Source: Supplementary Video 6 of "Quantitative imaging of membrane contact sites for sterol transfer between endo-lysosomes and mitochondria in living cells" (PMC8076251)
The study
The authors use live fluorescence microscopy, soft X-ray tomography and image analysis to study the spatial relationship between late endosomes/lysosomes and mitochondria in human skin fibroblasts, with an interest in cholesterol transport. NPC2 is a small soluble sterol-binding protein of the endo-lysosome lumen; its loss causes Niemann Pick type C disease.

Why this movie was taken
It is one of several small regions cropped from time-lapse recordings made to look at the two organelles over time. The cells are NPC2-deficient patient fibroblasts given 100 nM Alexa546-labelled bovine NPC2 for 72 h, which marks endo-lysosomes containing NPC2 (red), and MitoTracker Green for 30 min, which marks mitochondria (green). Single panel, two-colour overlay, spinning disk confocal, 60x oil objective, 37 °C. One image per second for 3 min (180 frames). No clock or scale bar is seen in the two frames available, and the scale of this crop is not stated.

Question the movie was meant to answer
How do endo-lysosomes and mitochondria move, change shape and lie relative to each other over time?

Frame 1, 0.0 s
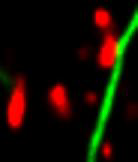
In these patient fibroblasts, endo-lysosomes that lack their own NPC2 have been resupplied with it: the cells took up Alexa546-NPC2 by endocytosis over 72 h and now hold it in the lumen. Known from other work, NPC2 picks up cholesterol freed from lipoproteins and passes it to membrane-bound NPC1, after which sterol can leave for other membranes, mitochondria among them, partly through organelle contact sites. Both organelles travel on microtubules, so the movie can test whether they meet briefly, stay together or move jointly.

At the start, one long, unbranched mitochondrion, its matrix filled with MitoTracker, runs through this patch of cytoplasm and bends where a large endo-lysosome lies against it. The two signals overlap only in a narrow strip there, so the organelles are side by side; the membrane gap is too small for light microscopy to resolve, so a true contact, or one that causes the bend, remains a guess. Most other endo-lysosomes lie clear of the mitochondrion. They vary in NPC2 signal, through unequal cargo or focal depth, and several are elongated, perhaps tubulating or made of adjoining vesicles. A faint NPC2 bridge links the abutting endo-lysosome toward its rounder neighbour, possibly a thin tubule or just blur.

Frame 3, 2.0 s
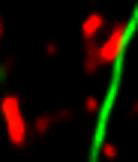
The endo-lysosomes rearrange within a second or two while the mitochondrion only flexes, as expected if small vesicles are pulled and jostled by motors and the long mitochondrion resists. The abutting endo-lysosome stays beside it but swings and stretches to lie along its upper segment. Their overlap thins at 1 s, then returns as a longer strip, so proximity persists while its extent fluctuates. The mitochondrion's sharp bend relaxes into a gentler curve, so the two may be mechanically coupled, though separate cytoskeletal forces could do the same.

The rounder neighbour moves away and elongates, and the original NPC2 bridge is lost, arguing against a stable tether. Dim NPC2 signal now joins the pair on the side away from the mitochondrion, perhaps a tubule or small vesicles passing. Farther off, one large endo-lysosome reorients and lengthens; another rounds up, then only dim signal remains nearby, probably because it left focus. The small ones beside the mitochondrion barely shift, so drift of the whole field cannot explain these movements.

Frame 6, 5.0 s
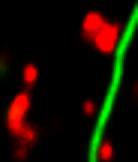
The endo-lysosomes now exchange neighbours with each other more readily than with the mitochondrion. The abutting one hugs the mitochondrion through 4 s, then by 5 s it rounds up, loses the overlap strip and joins its round neighbour. It remains close by, but the mitochondrion holds its course and keeps a bend, so the bend does not need that overlap, weakening the coupling guess. The pair's return fits brief, repeated encounters, as in kiss-and-run fusion, though lumenal mixing cannot be seen.

The distant rod-shaped endo-lysosome swings and slides, then a bead appears at its tip at 4 s and separates by 5 s, leaving a faint NPC2 strand. The rod shortens, which suits tubule fission; however, a dim vesicle had been approaching and disappears then, so it may simply have arrived. At its other end the rod curves toward another approaching vesicle, perhaps docking. Weak MitoTracker-channel signal within the rod could be an out-of-focus mitochondrion or autofluorescence.

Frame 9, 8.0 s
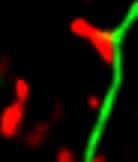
The mitochondrion is now drawn sideways toward the endo-lysosome pair, so a local pull is likelier than passive bending. By 6 s its straight upper segment kinks toward the pair, with strong NPC2 and MitoTracker overlap at the apex; at 7 s the pair separates, and the part beside the mitochondrion keeps the overlap. By 8 s the endo-lysosomes look joined again, stretching outward and along the mitochondrion, and a thin MitoTracker spur leaves the kink over them. Kink and overlap returning together revive the coupling I had discounted. A contact site could transmit the pull, or motors could draw a mitochondrial tubule along a shared microtubule; a mitochondrial branch lying above or below would also give the overlap.

The distant rod regains its bead: a strand at 6 s, one smooth body at 7 s, then a necked bead at 8 s. This argues against completed fission at 5 s and suggests repeated constriction or re-fusion. The vesicles at its other end move off, so no lasting docking occurred.

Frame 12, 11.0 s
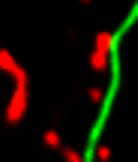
The endo-lysosome pair separates, while the part beside the mitochondrion stays at the kink. By 9 s an NPC2 bead lies well away, apparently linked to it by a faint arching strand, which suggests a drawn-out tubule breaking up. The mitochondrial spur disappears then too, but the kink persists through 10 s and softens by 11 s, when the now two-lobed endo-lysosome touches only with its upper lobe. The pull has probably eased without the association ending, so proximity outlasts the deformation.

The distant rod leans toward the freed bead at 9 s, and by 10 s the bead has gone and the rod is a long curved body, still continuous at 11 s. Fusion with the bead could explain this, but so could joining a vesicle from outside the crop; the bead may also have moved toward the dim strand and vesicle seen elsewhere at 10 s. Nearer the mitochondrion's lower end, dim NPC2 signal organizes into a tubule by 9 s, then resolves into a bright bead and remnant by 11 s, consistent with fission.

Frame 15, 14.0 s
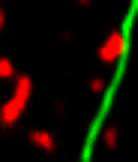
The abutting endo-lysosome now travels with the mitochondrion, the best support so far for mechanical coupling. At 12 s its lobes draw together and broad NPC2-MitoTracker overlap returns at the mitochondrial kink, persisting at 13 s. By 14 s the kink has largely straightened, and the endo-lysosome has shifted sideways by about as much as the mitochondrial segment beside it, with thin overlap kept. The mitochondrion's lower part and the small endo-lysosome near it do not make this shift, so whole-field drift is unlikely. A tether could carry the endo-lysosome along as tension relaxes; motors on a shared microtubule could do the same.

The distant curved endo-lysosome narrows at its bend, then separates there by 13 s, and the gap remains at 14 s. This suggests fission, or parting of two vesicles that never fused. Near the mitochondrion's lower end, a faint strand at 12 s and one elongated body by 14 s weaken my earlier fission reading: bead and remnant may have stayed connected or rejoined.

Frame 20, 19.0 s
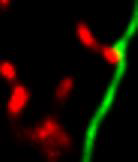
The abutting endo-lysosome divides into two bodies, and the one beside the mitochondrion keeps that association as its partner moves away. A neck forms at 16 s and thins to a faint NPC2 strand by 17 s; the strand persists at 19 s, so scission is unproven. The mitochondrion is already bent at 17 s, when overlap is briefly lost. By 18 s overlap returns and the mitochondrion is drawn into a broad peak toward the inner body. Outer body, strand and peak form a chain that could carry tension, but the earlier bend shows that visible overlap is not required.

The distant rod shortens by 15 s as a dim tubule appears near its tip; a similar tubule lies well clear at 16 s, then disappears. This suits a departing tubular carrier, though its origin is uncertain. The rod and its former neighbour are faintly bridged again at 19 s, favouring repeated encounters. Meanwhile, the small endo-lysosome beside the mitochondrion lengthens and moves away, so not every neighbour is held there.

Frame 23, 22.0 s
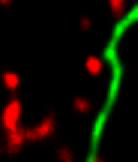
The endo-lysosome pair finally parts, and the mitochondrion bends again without it. At 20 s the outer body moves off as the NPC2 strand fades. By 21 s the strand is gone, so scission is likely, and a body farther up beside the mitochondrion is probably the departed partner. The inner body rounds up and shifts away, opening a visible gap. The mitochondrion bows the same way and by 22 s forms a compact, pointed kink near it. This lag could reflect a tether too thin or unlabelled to see, perhaps ER, or motors drawing out a mitochondrial tubule along a shared microtubule. My earlier chain of outer body, strand and peak is therefore not needed to sustain the bend.

The distant rod merges visually with its neighbour at 21 s, then separates at 22 s, again fitting brief encounters. The dim cluster compacts at 20 s, then extends into a beaded tubular chain that reaches the rod by 22 s; whether they have fused is unclear.

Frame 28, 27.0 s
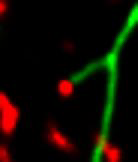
The mitochondrion now sends out a thin side branch whose tip follows the inner endo-lysosome, the clearest sign yet that the two move together. A dim MitoTracker-filled tubule leaves the kink at 23 s. Tip and endo-lysosome then pause nearly together, advance again at 26 s, and touch at 27 s with the endo-lysosome leading. Small gaps come and go, so a tether would have to be flexible or unlabelled; motors pulling both along one microtubule remain possible. In other cells, kinesin-1 draws out such tubules, helping build mitochondrial networks. The parent mitochondrion straightens as the branch lengthens, so the kink at 22 s was probably the branch's base forming.

Lower down, an endo-lysosome appears across the mitochondrion at 24 s. NPC2 signal overlaps the mitochondrion from 25 s, perhaps from the small vesicle that had been approaching, and both signals shift along it together. The distant rod rejoins its round neighbour from 24 s, while the chain fades and an elongated vesicle lies clear by 25 s, arguing against lasting fusion.

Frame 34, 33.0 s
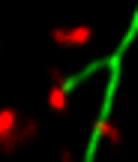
The mitochondrial branch tip and the inner endo-lysosome now behave as a loosely linked pair. From 28 to 30 s they swing in opposite directions sideways, so no rigid link holds them. From 30 s they move in step at nearly constant spacing: outward until 32 s, stretching the branch, then back together by 33 s, when weak NPC2 signal overlaps the tip. A shared reversal while the branch base shifts much less strengthens the case for a flexible tether, probably with opposing motors or membrane tension setting direction; motors on one microtubule remain possible.

Lower down, the NPC2 signal that crossed the mitochondrion resolves by 28 s into two bodies on opposite sides. One slides down and away; the other, or a replacement, overlaps the mitochondrion again at 33 s, so these contacts look transient. An endo-lysosome entering above elongates, rounds up, then appears beaded and rebridged. The elongated vesicle dims into a strand between the inner and distant endo-lysosomes at 32 s, but this bridge does not last.

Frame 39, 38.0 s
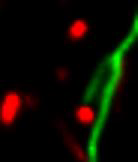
The inner endo-lysosome appears to tow the mitochondrial branch back toward its parent. The branch keeps roughly its length and swings about its base like a hinge. The endo-lysosome travels fastest from 34 to 36 s, then halts near the parent; the tip lags and closes most of the gap over the next 1–2 s. Because both move across the branch's axis, motors running along a single fixed microtubule fit less well than a flexible tether, although a microtubule sweeping sideways could carry both. The branch also dims, probably by tilting out of focus or thinning.

The small endo-lysosome overlapping the parent at 33 s spreads along it, emerges on the inner side by 35 s, and sits between parent and inner endo-lysosome at 36–37 s. It vanishes by 38 s, consistent with fusion, though loss of focus is possible. The upper endo-lysosome repeatedly extends and loses a tail, suggesting tubule retraction or departure. A dim NPC2 tubule approaches the parent's lower end.

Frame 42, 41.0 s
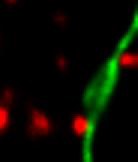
The inner endo-lysosome switches partner, from the mitochondrial branch tip to the parent mitochondrion. It touches the tip at 39 s, overlaps the parent by 40 s, then slides down the parent by 41 s while the tip stays behind and the gap between them opens. Any tether to the tip has therefore slackened or let go, so the towing I inferred was temporary at most. The branch broadens and folds against its parent, and dim MitoTracker signal fills the space between; the tip may be about to fuse into a loop, or may simply lie above or below.

From 39 s the parent dims beside the inner endo-lysosome, and from 40 s also just above the branch base, where a diffuse NPC2 streak has been replaced by a compact endo-lysosome. In other cells lysosomes mark mitochondrial fission sites, but faint signal still bridges both places, and tilt out of focus could explain it.

The lower tubule leaves the parent and compacts toward the distant rod. The upper endo-lysosome vanishes abruptly at 41 s, probably leaving focus.

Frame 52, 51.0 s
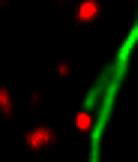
The inner endo-lysosome returns from the parent mitochondrion to the branch tip, so the partner switch I described was temporary. It overlaps the parent until 43 s, loses that overlap by 44 s as it moves back up, then sits against or between parent and tip. By 51 s it lies just beyond the tip, with a gap to the parent. A flexible tether would allow this, but so would confinement between two mitochondrial arms.

The branch narrows again and its tip stays free, so no loop has formed. The parent remains continuous where it had dimmed, making fission there unlikely. The endo-lysosome by the branch base is gone by 46 s, when strong NPC2 overlap appears farther up the parent, perhaps because it travelled along it.

At 43 s the neighbouring NPC2 cluster extends into a long tubule reaching the inner endo-lysosome. It withdraws and compacts by 46 s, consistent with a brief encounter; cargo exchange cannot be judged.

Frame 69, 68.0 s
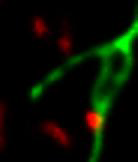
The mitochondrion now puts out a second, longer branch that no endo-lysosome leads. A MitoTracker-filled web at the first branch's base at 54 s becomes a thin tubule by 56 s, with a bulbous tip at 57 s. The tubule grows toward a dim endo-lysosome that has been nearly still, reaches it at 56 s and passes it by 57 s. That vesicle stays beside the shaft, drifting only slightly, while the tip pauses until 60 s, advances again by 65 s, then slows. Towing by it is therefore unlikely; motors acting on the mitochondrion could draw the tubule out, perhaps along a track the vesicle also uses. The tubule later brightens and beads, perhaps as matrix fills it unevenly.

The first branch appears joined to its parent at 60–62 s, is free again at 65 s, and meets it once more by 68 s, enclosing two gaps. Lasting fusion remains unproven. The inner endo-lysosome stays near this tip for much of the interval and moves with it back to the parent by 68 s, supporting intermittent association. The NPC2 cluster reaches this endo-lysosome and the parent at 62 s, then withdraws, another brief encounter.

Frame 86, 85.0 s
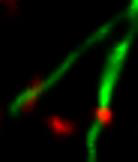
The first mitochondrial branch is absorbed alongside its parent, and its old base at the junction lets go. Its tip leaves the parent by 74 s and closes an open loop again at 79 s. By 82 s the loop is gone: one thick, bright MitoTracker-filled segment replaces both arms, and the second branch keeps only a thin link to the parent. Tip fusion followed by fission at the base would explain this, but so would the arms zippering together, or overlapping with their signals summed.

The inner endo-lysosome stays at the tip or meeting point throughout and ends where thick meets thin mitochondrion, so it marks this site without being shown to act there.

The dim endo-lysosome beside the second branch's shaft now joins it. It reaches toward the branch from 69 s, overlaps it from about 75 s and crosses to its other side by 78 s. It keeps its place on the shaft until 83 s. A fainter NPC2 spot already lies nearer the tip at 82–83 s, and at 84 s NPC2 signal there is linked to a tubule from the neighbouring cluster. The dim vesicle may have run to the tip, or a different one may have arrived. Another endo-lysosome passes down the parent's far side and leaves by 85 s.

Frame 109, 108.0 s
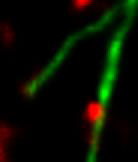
The inner endo-lysosome stays on the mitochondrion where thick meets thin for the whole interval, yet it is not fixed to one face. It lies on the outer side at 89 s, overlaps the mitochondrion most strongly at 96 s, and sits on the inner side by 104 s. A flexible or sliding contact would allow this, as would rolling around the tubule. MitoTracker signal dips beneath it at times but is never lost, so long residence here has not led to visible fission. The thick segment narrows but stays single, making chance overlap of two arms less likely than fusion or tight zippering.

The second branch stops advancing and, after 100 s, retracts while bowing near its middle. Two dim endo-lysosomes now accompany its end, one at the tip and one a little behind. They draw together at 95–100 s, then part again, and one caps the tip by 108 s. Their association survives the reversal, perhaps through tethers or shared motors. A thinning behind the tip at 104 s refills.

The elongated endo-lysosome leaves view by 104 s. New NPC2 signal lines the lower mitochondrion at 108 s, either a tubule from the inner endo-lysosome or a passing vesicle.

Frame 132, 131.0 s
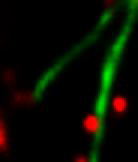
A strongly NPC2-filled endo-lysosome transfers from the second branch to the parent, so a vesicle can change mitochondrial arms within seconds. An NPC2 tubule from above touches the branch's bend at 112 s and withdraws. By 118 s the endo-lysosome itself sits on the branch, which kinks beneath it as both shift toward the parent. At 121 s it is a streak spanning both arms, and by 122 s it is round on the parent's outer face. It then runs down beside the parent, stops by about 125 s across from the inner endo-lysosome, and lies just clear at 131 s. No other filled vesicle is near and its NPC2 signal is alike before and after, so this is probably one body crossing over or under, perhaps between microtubules. The branch's bend outlasts it and straightens by 131 s.

The inner endo-lysosome slides down the parent from 108 to 116 s, then stays on its inner face. The bright matrix segment's lower end shifts with it at first, but from 123 s tapers gradually, so it no longer marks a sharp boundary.

The second branch stretches and thins behind its tip at 116 s, then recoils by 120 s without breaking. The tip endo-lysosome separates from 112 s, while the one behind stays to 129 s.

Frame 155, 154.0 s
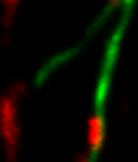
The inner endo-lysosome gains a partner across the mitochondrion: the vesicle that had transferred from the second branch. The gap between it and the parent closes, and by 133 s the two NPC2-filled bodies form a bar over the parent. They turn obliquely by 139 s and compact into one body on the inner face by 146 s, perhaps by fusing. The body looks two-lobed and stretched along the mitochondrion at 150 s and is a shorter rod by 154 s. It could therefore be a docked pair still reorienting, or a fused body joined briefly by the dim vesicle below. Its NPC2 signal stays close to the sum of the two, so neither has left. NPC2 signal keeps touching or overlapping the parent throughout, so the mitochondrial association survives this exchange, without visible fission there.

The second branch thins sharply near its middle, almost losing MitoTracker signal at 142 s, while its tip retracts slightly. Constriction or tilt out of focus could explain this; faint signal argues against completed fission, and no labelled endo-lysosome sits at the thinning. NPC2 signal leaves the tip by 139 s, further weakening a lasting tether there.

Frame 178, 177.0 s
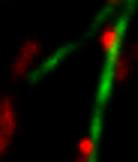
Another strongly NPC2-filled endo-lysosome runs up the parent and crosses it, the reverse of the transfer at 121 s. It appears against the parent's outer face at 165 s, bridged to the docked bodies opposite. Those keep their signal, so it probably came from another focal level or outside the crop. It runs up beside the parent through 168 s and abuts the inner face by 169 s, so it has probably passed over or under. At 170–171 s it lies against the second branch, with weak MitoTracker signal briefly linking the two arms. It is back at the parent by 172 s, parts slightly at 173 s and overlaps again at 177 s. Such visits suggest crossing tracks with brief capture at either arm.

The endo-lysosome already on the parent comes apart. It lengthens into two lobes by 158–162 s, joined by a thin NPC2 neck at 166 s and clearly apart by 169 s. This favours a docked pair over fusion, though fission of a fused body would look alike. The upper body keeps its mitochondrial overlap until 173 s, then slides down by 177 s as its partner leaves. Matrix signal beads where it had been but remains continuous. The second branch's thin middle refills at 162–166 s, then dims again.

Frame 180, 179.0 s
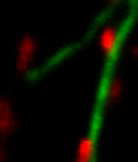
The parent mitochondrion pivots around the upper endo-lysosome instead of pulling away from it. The endo-lysosome barely moves, while the mitochondrial segment above swings outward into a shallow bend. NPC2 overlap persists at its lower edge, as a local contact would allow, though crowding or separate cytoskeletal forces could also do this.

A dim endo-lysosome on the parent's outer face lingers until 178 s, then appears to slide down alongside it by 179 s. The mitochondrion does not slide with it, so this fits a motor-driven run on a parallel microtubule, passing without capture. The lower endo-lysosome stays against the inner face and lengthens downward, perhaps rejoined by a vesicle below.

Matrix signal evens out where the parent had thinned at 177 s, and the second branch's middle refills again, so neither thinning led to fission. A dim endo-lysosome meets that branch's tip. To the end, most associations look local and reversible, and light microscopy cannot show whether sterol passes between the organelles.

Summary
In these NPC2-deficient fibroblasts, endocytosed NPC2 fills the endo-lysosome lumen. NPC2 normally helps release cholesterol, which may reach mitochondria through close contacts, though neither sterol nor the membrane gap is visible here. Endo-lysosomes rearranged within seconds, while the mitochondrion remodelled over tens of seconds. One endo-lysosome lay against the mitochondrion at 0 s, shifted sideways with it by 14 s, and separated from its endo-lysosomal partner at about 20–21 s. From 23 s a mitochondrial branch grew out with its tip following the remaining body. Both swung back toward the parent by 38 s, and the endo-lysosome touched the parent at 40–43 s. A second branch extended from about 54 s, passing a nearly still endo-lysosome, and retracted after 100 s. The first branch merged visually with its parent by 82 s, through fusion or tight zippering, and the endo-lysosome sat at the resulting thick-to-thin boundary. It later slid down the parent. Another vesicle crossed from the second branch to the parent at 121 s and joined it at 133 s; the joined bodies came apart by 169 s. A further vesicle ran up the parent and crossed toward the second branch at 165–171 s. The parent stayed continuous to 179 s despite beading and thinning. Probably motors, flexible tethers and crowding all contribute.

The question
The movie answers this partly. Endo-lysosomes move quickly, stretch, round up, form tubules, pair briefly and can pass from one mitochondrial arm to another in seconds. Mitochondria bend, branch, retract and thin. Many encounters are brief, but some endo-lysosomes remain beside a mitochondrion for tens of seconds while sliding, changing sides or losing overlap. The frames at 0 and 14 s show continued apposition as the mitochondrion shifts, 38 s shows the endo-lysosome beside the branch tip, 85 s shows it at the boundary, 121 s shows a vesicle spanning two arms, and 179 s shows two bodies against the parent. Joint movement at 30–33 s supports intermittent coupling. The movie cannot establish true membrane contact, sterol transfer, typical frequencies or an effect of NPC2: it is one crop, one focal plane, without a control.

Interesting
The first mitochondrial branch grew behind an endo-lysosome, whereas the second grew past one that stayed put. Endo-lysosomes may sometimes tow mitochondrial tubules, or both may share a motor track. Joint movement is clear but towing is only moderately likely. Labelling microtubules and ER, then inhibiting kinesin-1 or disrupting candidate tethers, would help separate these.

An endo-lysosome stayed at the thick-to-thin boundary from 85 to 108 s without visible fission. Prolonged proximity may not be enough for division, or this may have been a fusion or matrix boundary. I am confident about the residence, not its function. Drp1 and Mfn2 imaging with a photoactivatable matrix protein could test this.

The second branch's middle thinned at 142 s, refilled at 162–166 s, dimmed and refilled again, with no labelled endo-lysosome there at 142 s. This could be reversible constriction or matrix redistribution; tilt out of focus makes me unsure. Fast volumetric imaging of outer membrane and matrix, with a membrane-potential dye, could distinguish them.

